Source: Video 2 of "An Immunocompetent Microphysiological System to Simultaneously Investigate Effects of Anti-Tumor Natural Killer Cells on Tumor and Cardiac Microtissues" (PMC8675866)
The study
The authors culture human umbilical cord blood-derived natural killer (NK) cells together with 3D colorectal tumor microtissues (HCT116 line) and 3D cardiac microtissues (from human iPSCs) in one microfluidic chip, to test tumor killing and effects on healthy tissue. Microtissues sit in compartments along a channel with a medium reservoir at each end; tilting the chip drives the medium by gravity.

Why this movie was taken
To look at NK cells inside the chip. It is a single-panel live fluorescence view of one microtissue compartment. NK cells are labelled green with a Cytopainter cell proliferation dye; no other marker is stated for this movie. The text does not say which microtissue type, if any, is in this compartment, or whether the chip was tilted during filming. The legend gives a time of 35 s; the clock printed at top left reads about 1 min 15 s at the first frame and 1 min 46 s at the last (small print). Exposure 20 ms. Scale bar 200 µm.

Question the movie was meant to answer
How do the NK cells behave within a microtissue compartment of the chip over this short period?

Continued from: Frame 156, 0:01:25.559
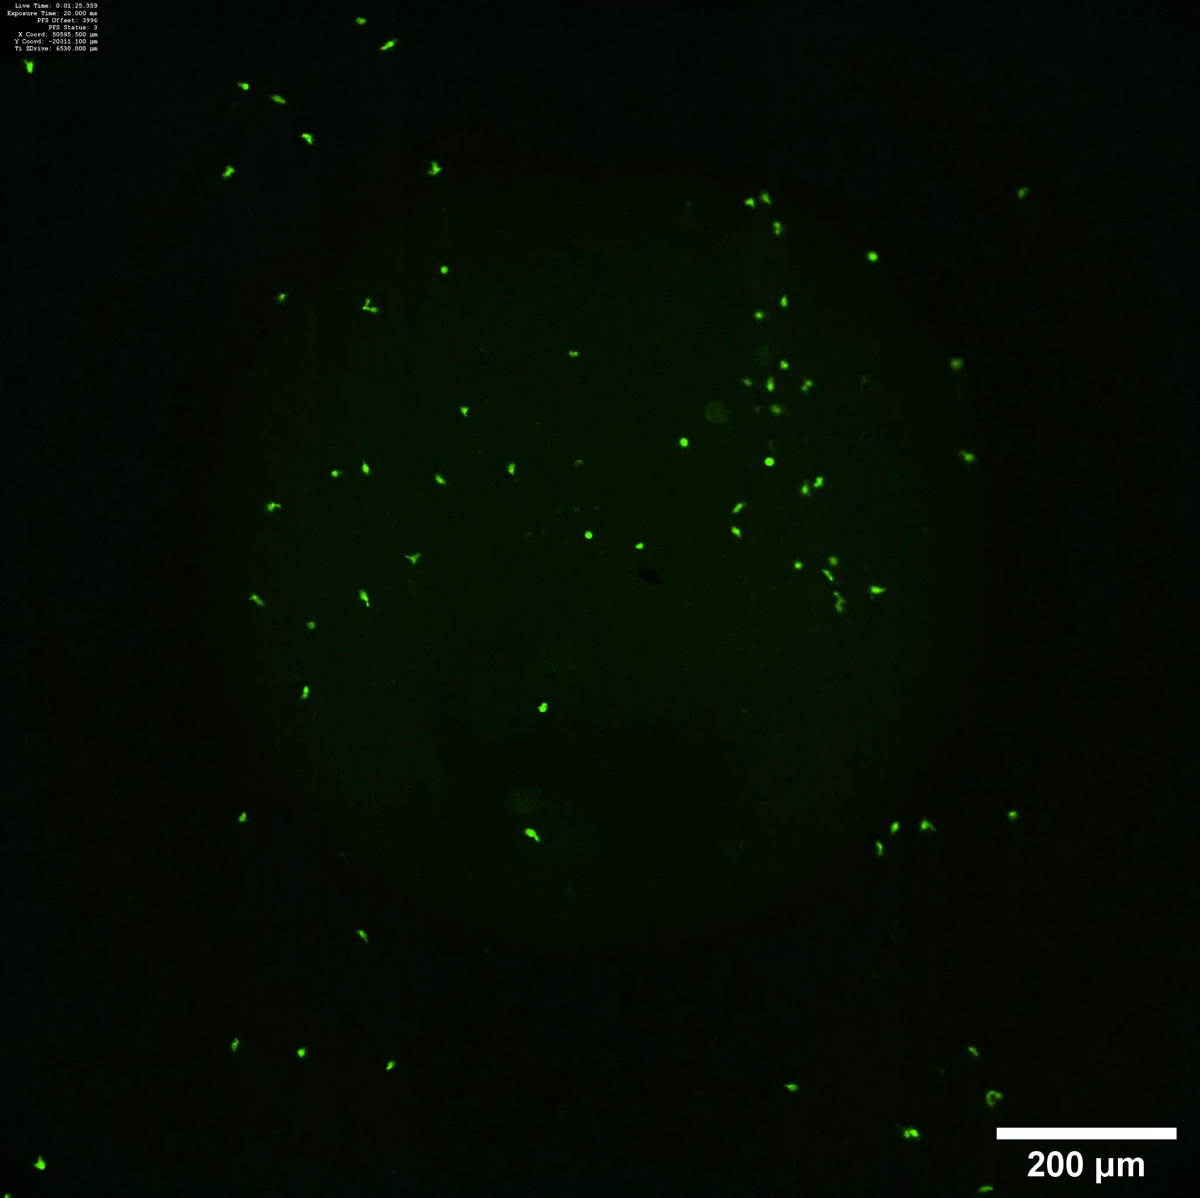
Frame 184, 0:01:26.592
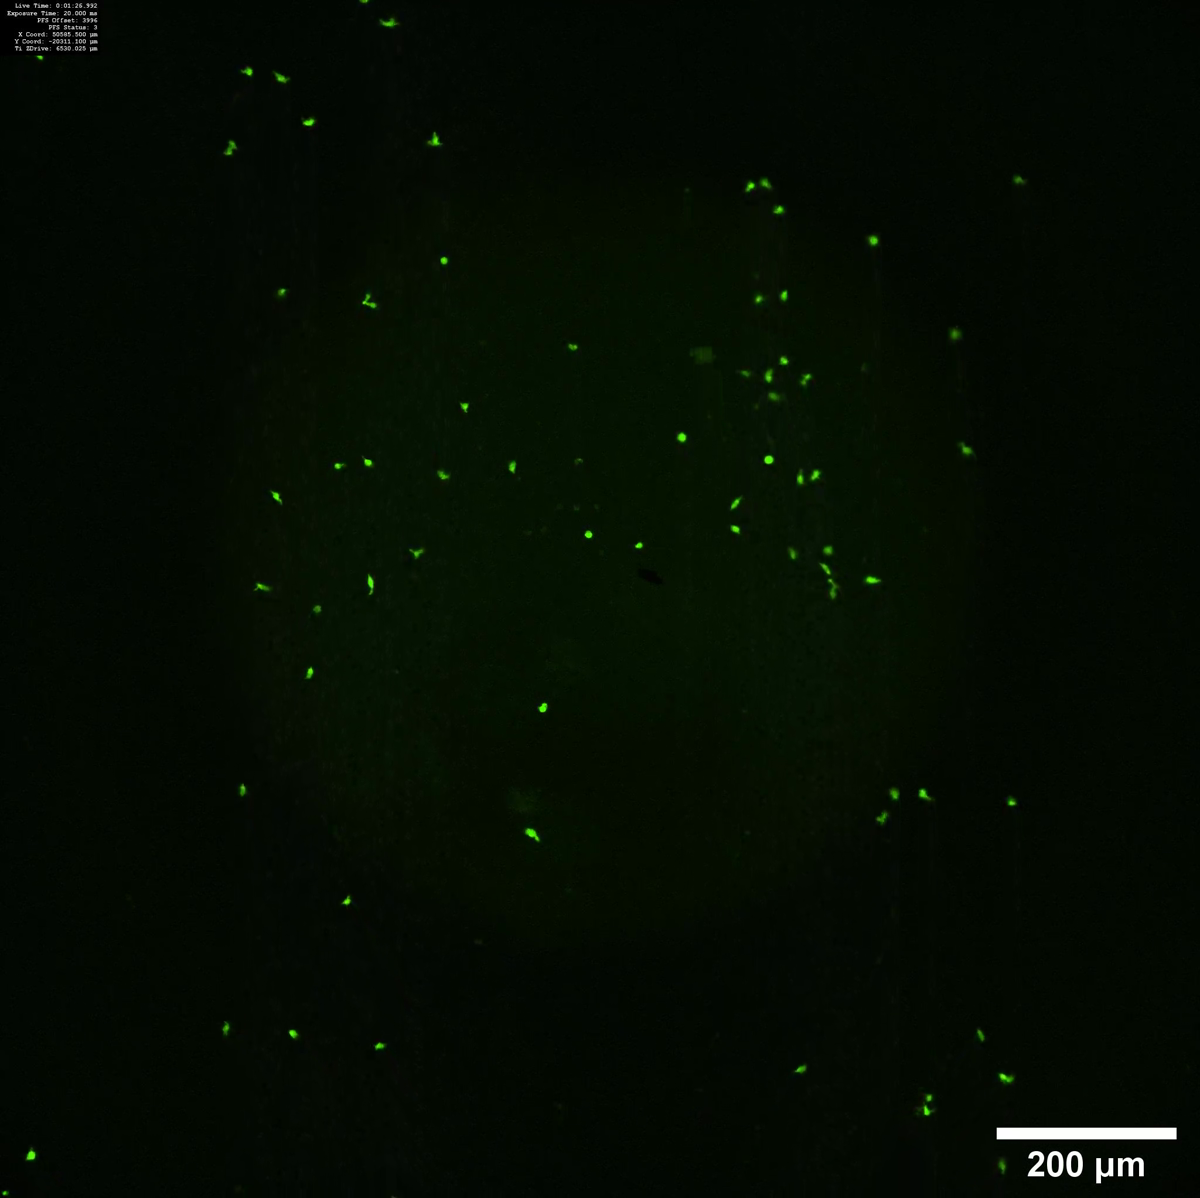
The NK cells stay in the same steady, layered current, with no sign yet of crawling or of capture at a target. Over about 1.7 s, upstream cells mostly travel 20–40 µm, parting to either side, while flank cells beside the centre swing inward by about 10–20 µm. The two upstream cells stay put, and the two innermost creep by only about 1 µm. Persistent paths of this kind fit a fixed geometry or a hidden object steering the medium, rather than the cells choosing a direction.

The strongly blurred cell advances evenly for about 68 µm, roughly twice as far as the blurred flank cell. That ratio was about 2.4 as it approached the slow zone and about 1.9 over the last two steps, so it remains in a somewhat slower layer, though still well above the sluggish zone.

The C-shaped cell now looks compact and bent, while a compact cell nearby becomes two-lobed. Tumbling can explain both; for the second, a partly overlapping neighbour is also possible.

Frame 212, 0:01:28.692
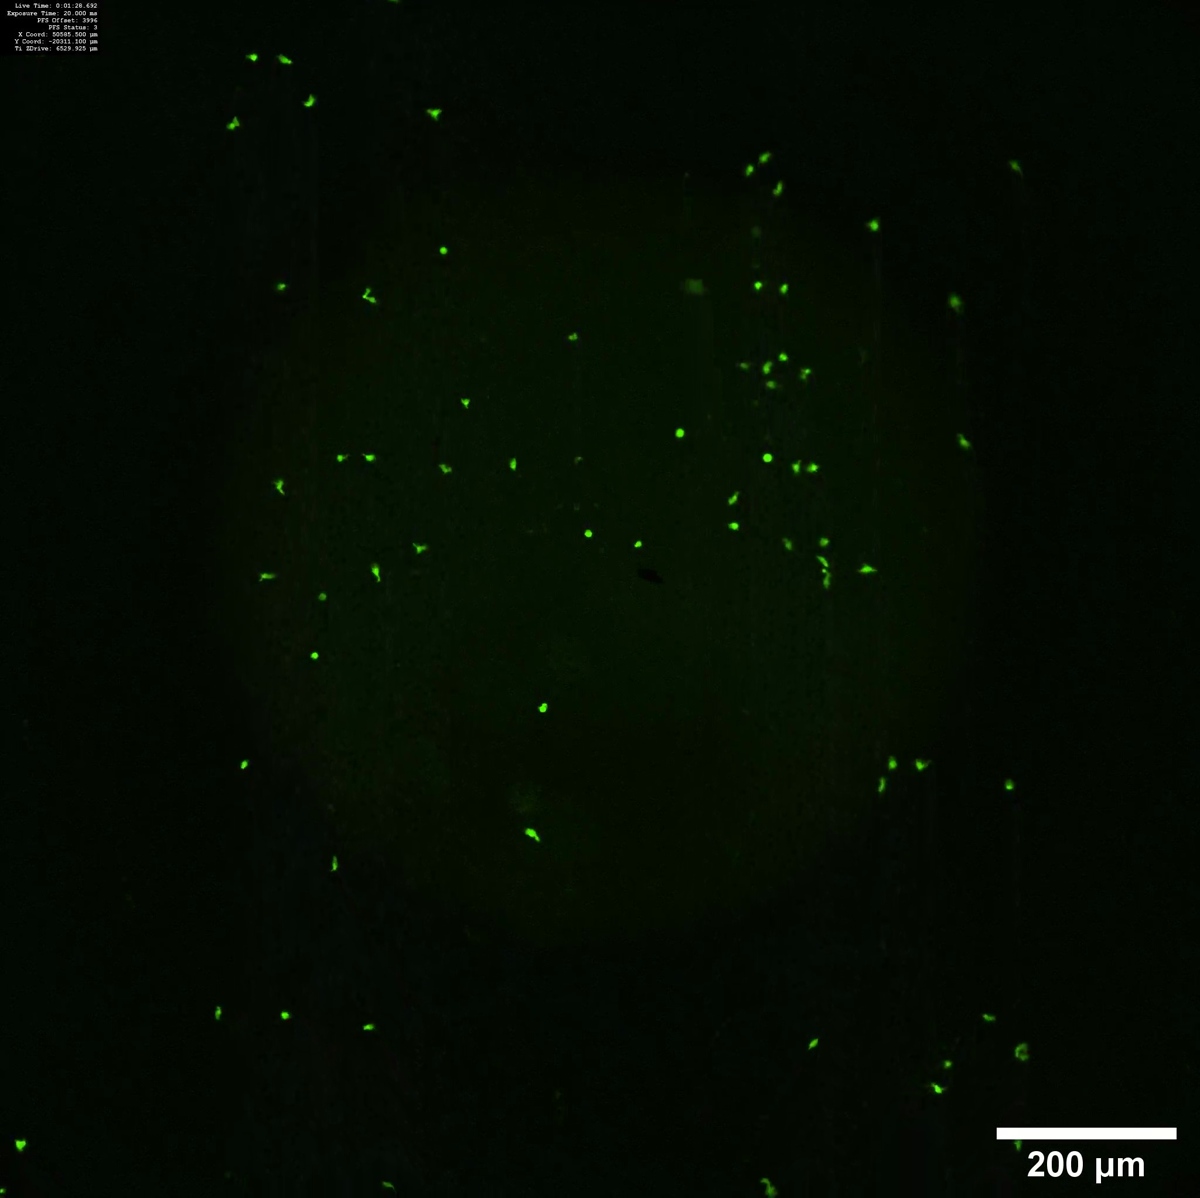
The current still dominates, and it now separates NK cells that looked paired, so closeness here need not mean adhesion. Upstream, two cells almost touching widen from about 15 to 30 µm apart in about 2 s, as one advances about 44 µm and the other about 28 µm. Shear or different heights explain this, and they argue against a firm bond between these two. By contrast, two flank cells lying end to end travel about 10 µm together; they may be joined, or may simply share a layer.

A second strongly blurred cell draws about 50 µm away from sharper cells on that flank, which advance only about 10 µm. Fast medium therefore spans more of the slow zone than the first blurred cell's path showed.

The two upstream cells hold position within a fraction of a micrometer, while the two innermost creep by 1–2 µm. The curled cell upstream, last seen compact, opens into a broad ring again as it drifts, while an elongated one becomes nearly round. A cell that runs from ring to C to compact and back to ring is most simply a tumbling curled body, though active reshaping cannot be excluded for every cell.

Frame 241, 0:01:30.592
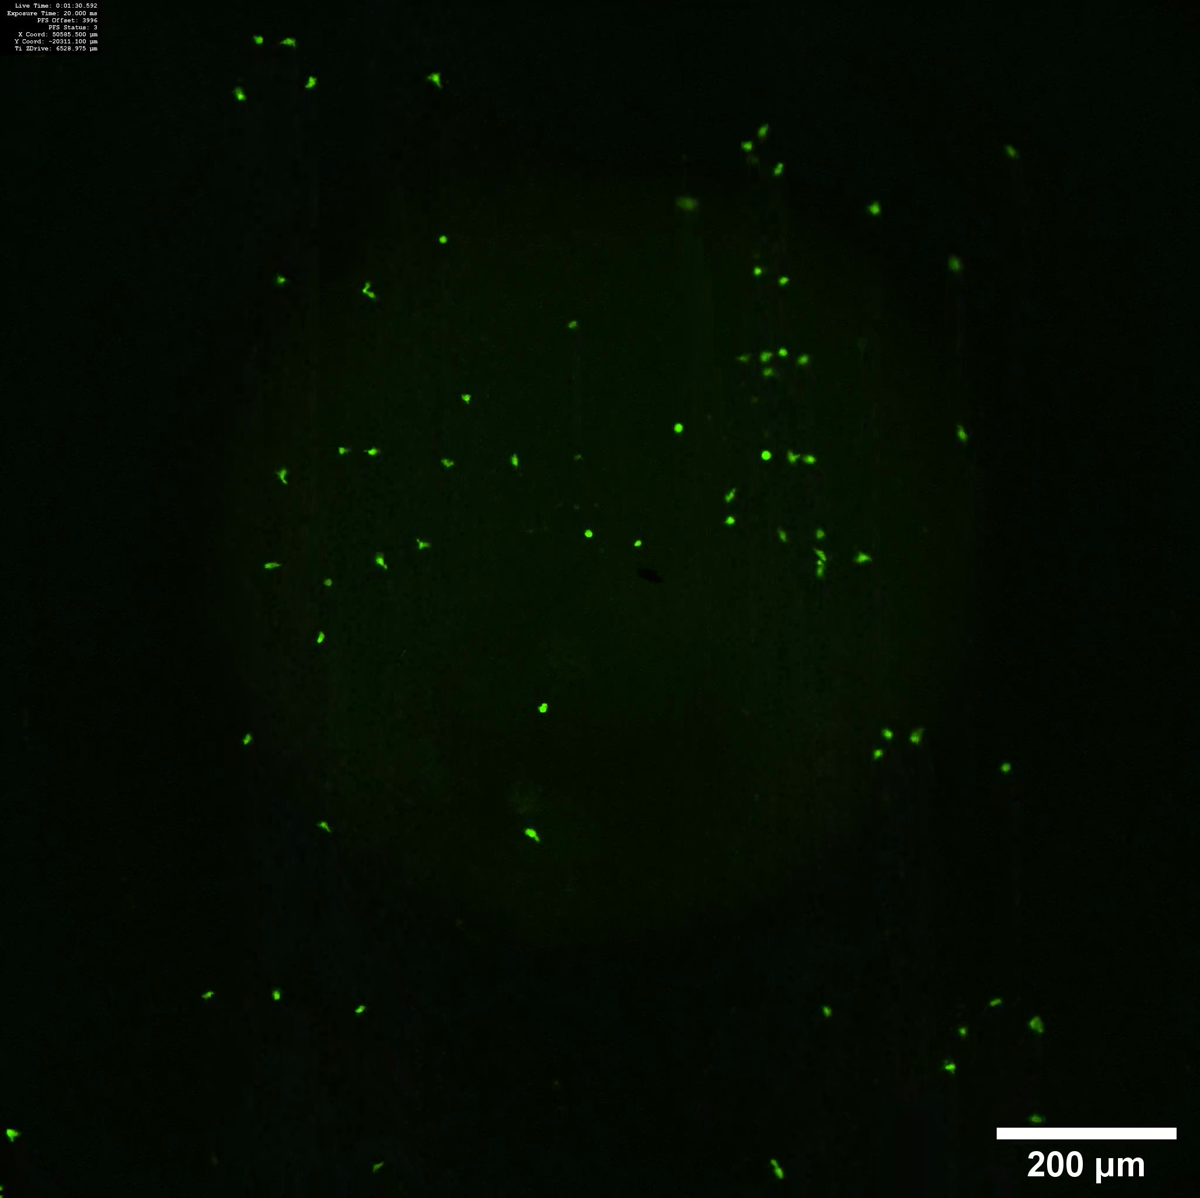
The current now carries the first strongly blurred NK cell out toward the downstream edge of the central region, and the cell has picked up speed. It covers about 93 µm in 1.8 s (near 51 µm/s, up from about 44), while the blurred flank cell gains only slightly, from about 21 to 23 µm/s. Its earlier slowing was therefore probably local, as if the fast medium dips or widens over the middle and tightens again beyond it.

Height also appears to sort neighbours within the gathering on one flank. Sharp, round NK cells advance only about 3–5 µm, while fainter cells within some 15–40 µm of them make 10–16 µm. The round cells probably lie in a lower, slower layer, perhaps settling or weakly attached; roundness alone does not show death.

The two upstream cells still do not move, and the two innermost creep by about 1 µm or less. The end-to-end pair keeps travelling together, so a bond remains possible. The broad ring upstream becomes a compact lobed outline as it drifts, again consistent with tumbling.

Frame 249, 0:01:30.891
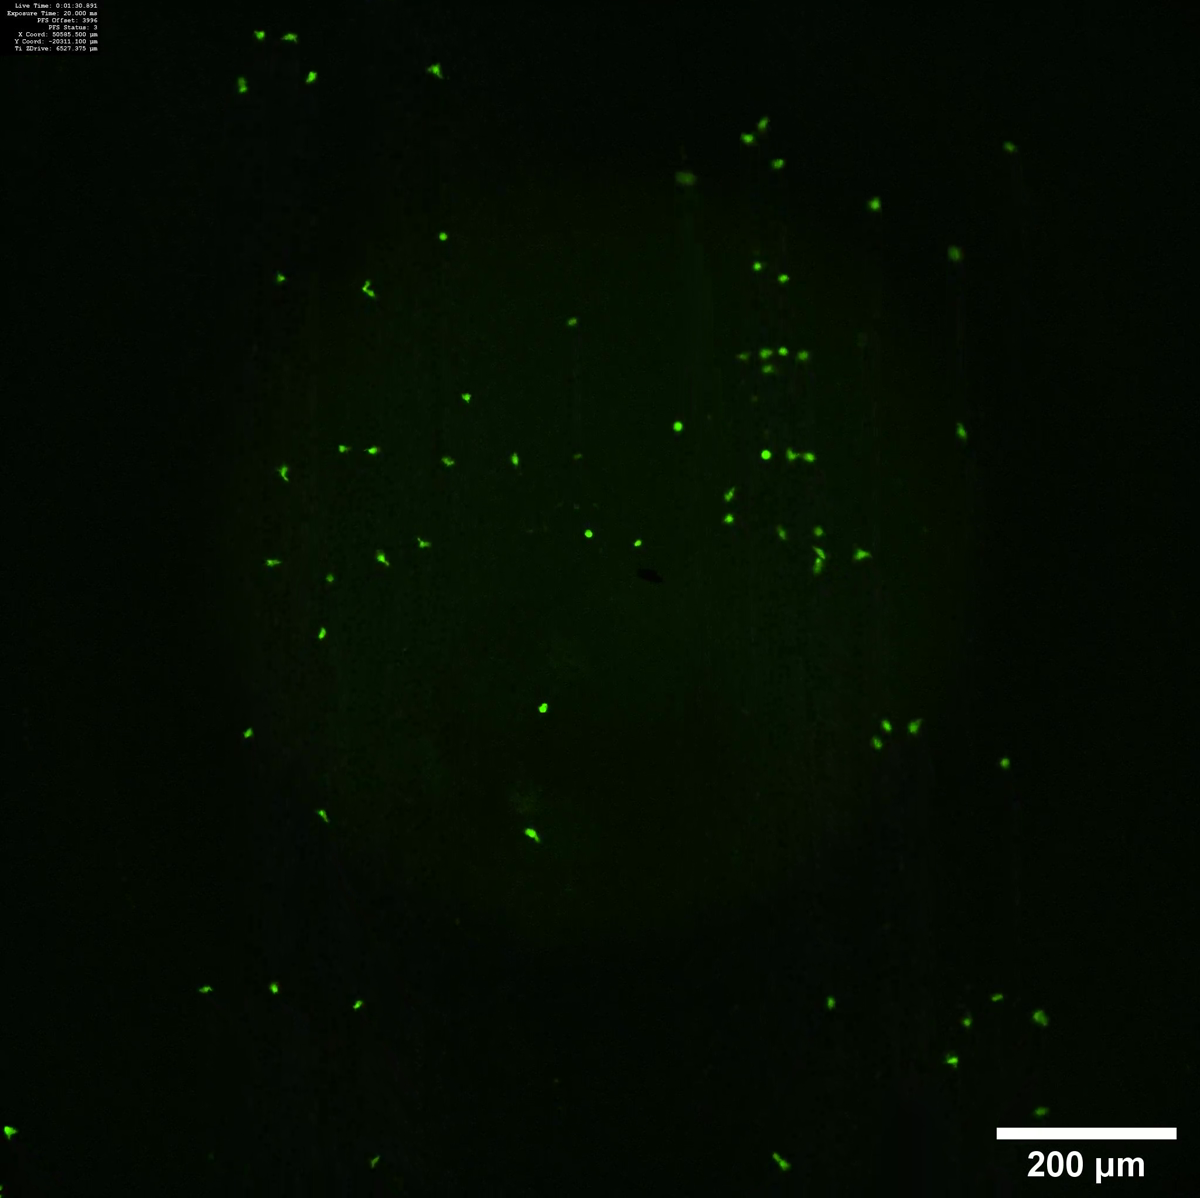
The current keeps carrying the NK cells along the same paths, and no change in cell behaviour is visible. In this short step the strongly blurred cell drifts about 28 µm toward the exit, the blurred flank cell about 12 µm, most upstream cells 6–12 µm and sharp cells near the centre only 0–3 µm. The two upstream cells remain in place, and the innermost pair moves less than half a micrometer.

The printed clock refreshes only about every 0.27 s and so lags; evenly paced pictures make this step about 0.5 s. That puts the strongly blurred cell near 56 µm/s and the flank cell near 24 µm/s, both close to their previous speeds, so the drive has not surged.

Outlines barely change over so short a time. That fits passive transport, but it is too brief to rule out slow crawling, or to tell whether the fixed cells are adherent or sheltered.

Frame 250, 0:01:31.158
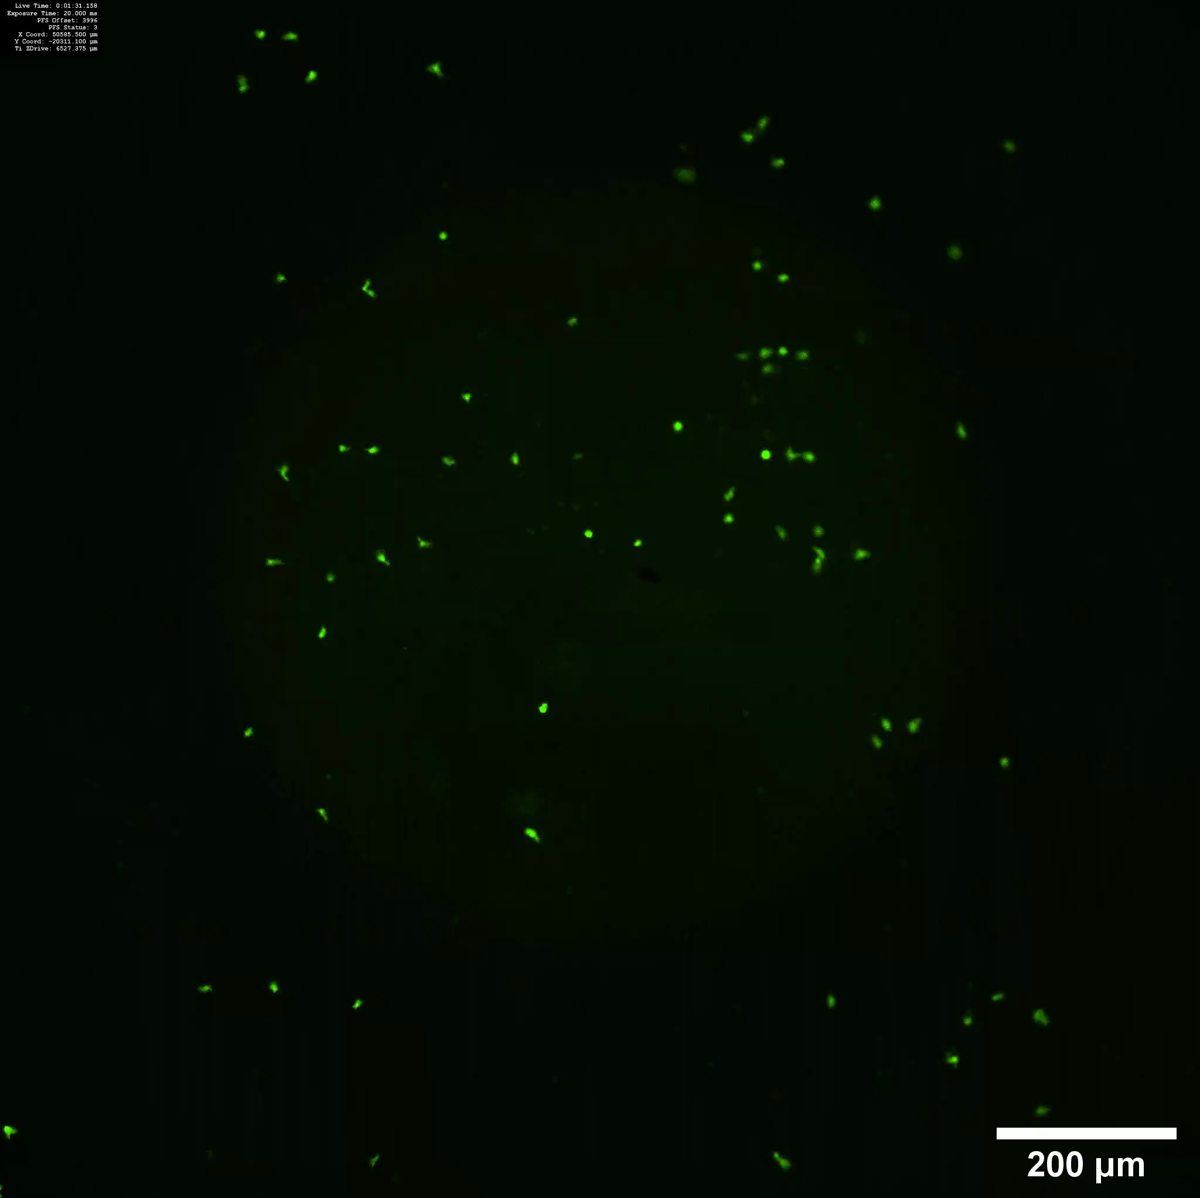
The NK cells keep drifting the same way at the same pace; the step is simply very short. This picture follows the last by only about 0.06 s, although the clock, which refreshes in jumps of about 0.27 s, happens to tick over here. The strongly blurred cell advances about 4–5 µm, the blurred flank cell and upstream cells about 0.5–1.5 µm, and the innermost and upstream pairs show no measurable movement.

Those distances correspond to about 60–75 µm/s for the strongly blurred cell and about 20 µm/s for the flank cell, within error of the speeds just before. The current has therefore neither weakened nor stopped.

Cell outlines are essentially unchanged, and no cell pair visibly joins or separates, so this interval adds nothing about crawling, adhesion or killing.

